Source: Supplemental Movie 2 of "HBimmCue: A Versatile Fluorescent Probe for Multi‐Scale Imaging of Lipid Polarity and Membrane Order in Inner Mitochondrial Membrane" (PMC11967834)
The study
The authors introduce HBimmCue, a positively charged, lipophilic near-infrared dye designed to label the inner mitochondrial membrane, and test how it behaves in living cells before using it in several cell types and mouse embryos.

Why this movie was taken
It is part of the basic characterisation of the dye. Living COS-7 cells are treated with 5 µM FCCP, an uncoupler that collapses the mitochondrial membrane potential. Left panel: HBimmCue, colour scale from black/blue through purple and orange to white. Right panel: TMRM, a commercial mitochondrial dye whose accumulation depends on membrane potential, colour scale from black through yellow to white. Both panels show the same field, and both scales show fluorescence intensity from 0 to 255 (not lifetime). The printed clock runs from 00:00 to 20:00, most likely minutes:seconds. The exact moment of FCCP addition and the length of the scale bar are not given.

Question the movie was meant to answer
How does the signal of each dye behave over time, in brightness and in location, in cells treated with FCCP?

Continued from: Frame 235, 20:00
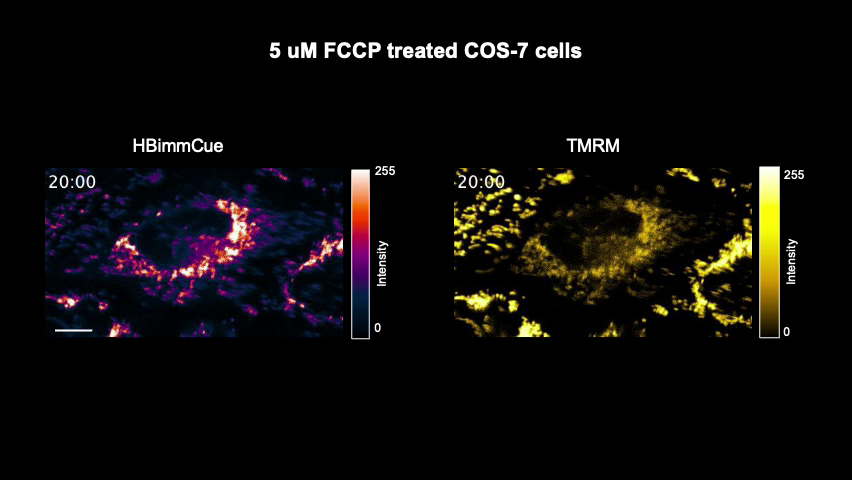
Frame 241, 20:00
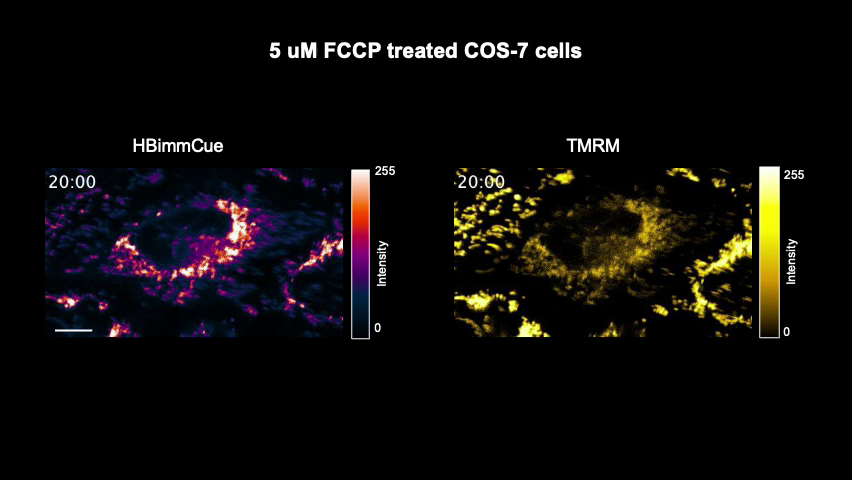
The cells show no new behaviour: the clock still reads 20:00 and both dyes match the previous frame in detail, so this is the same time point held on screen. The match therefore cannot mean that the central cell has stopped losing TMRM, and the first pass showed its mitochondria dimming further by 25:00.

The state at 20:00 stands. The central cell's mitochondria keep a weak TMRM signal around a nearly empty probable nucleus, as expected once FCCP has discharged most of the voltage and the freed cation has largely left the cell. HBimmCue stays near the top of its scale on the same perinuclear mitochondria, probably held by membrane binding, while the adjacent neighbours' mitochondria remain loaded with TMRM and so still polarised.

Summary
Respiring mitochondria keep their matrix negative, which concentrates the cationic TMRM; FCCP carries protons back in and collapses that voltage. At 00:00 the COS-7 mitochondria are strongly TMRM-loaded in dark cytosol. From 05:00 to 10:00 the central cell's mitochondria release TMRM, and a haze builds in its cytosol and probable nucleus. By 15:00 the cell is losing TMRM overall, probably across its plasma membrane. By 20:00 the probable nucleus is nearly empty, and by 45:00 the perinuclear mitochondria hold about a tenth of their starting signal, from residual voltage or nonspecific binding. HBimmCue stays bright on the same perinuclear mitochondria throughout, probably through membrane binding. A weak HBimmCue haze and a diffuse patch beside the nucleus also develop by 15:00; the patch, more than doubled, outlasts TMRM. The outer mitochondria lose about a third of their HBimmCue. Neighbouring cells keep much of their mitochondrial TMRM without haze, though it drifts down to about half in the left one and two thirds in the right. Lasting fragmentation is not established. The movie then replays from 00:00 to 20:00, which is not a second response.

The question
The movie answers partly: clearly for the contrast between dyes in the central cell, less so for how completely HBimmCue is retained and for FCCP as the cause. TMRM moves from mitochondria into the cytosol (00:00 to 10:00), then leaves the cell (15:00 to 20:00) and is nearly gone at 45:00. HBimmCue stays near the top of its scale along the perinuclear crescent; 00:00, 20:00 and 45:00 show this best. A lipid-binding inner-membrane probe behaved similarly in FCCP-treated HeLa cells while TMRM was lost (PMC10746544). Retention is not shown to be complete: diffuse signal rises beside and over the nucleus, and display saturation could hide perinuclear loss. Only one cell responds strongly, the time of FCCP addition is unknown, and there is no untreated control with TMRM. In the authors' Movie S1, whose legend mentions no FCCP, MitoTracker Deep Red also leaves mitochondria for the cytosol within about 15 minutes of imaging, so light-induced depolarisation must be considered here. Light microscopy at this scale cannot confirm inner-membrane location.

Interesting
First, neighbouring cells keep TMRM while the central cell loses it over tens of minutes, although FCCP acts immediately in other cells (PMC4244163). They may differ in FCCP uptake, respiratory reserve or reversed ATP synthase activity, or light stress may have tipped one cell. The difference is clear; its cause is unknown. Many cells could be followed across FCCP doses and light doses, with vehicle controls, with and without oligomycin, plus a plasma-membrane potential reporter.

Second, HBimmCue gains a diffuse patch beside the nucleus just as TMRM is released, and keeps it after TMRM has gone, while outer mitochondria weaken. A voltage-sensitive fraction moving to other membranes could explain this, but so could mitochondria out of focus. The brightening is clear; confidence in redistribution is low to moderate. Z-stacks with HBimmCue lifetime, an ER marker, a fixed inner-membrane marker and vehicle controls would help.

Third, the central cell's thin, radiating mitochondria give way to a compact, partly looped crescent by 45:00. This could be retraction or remodelling after uncoupling; confidence is low because outer organelles also fade and blur, and loops were transient below the nucleus. A potential-independent matrix fluorescent protein imaged in 3D, with OMA1 or DRP1 depletion, would test it.

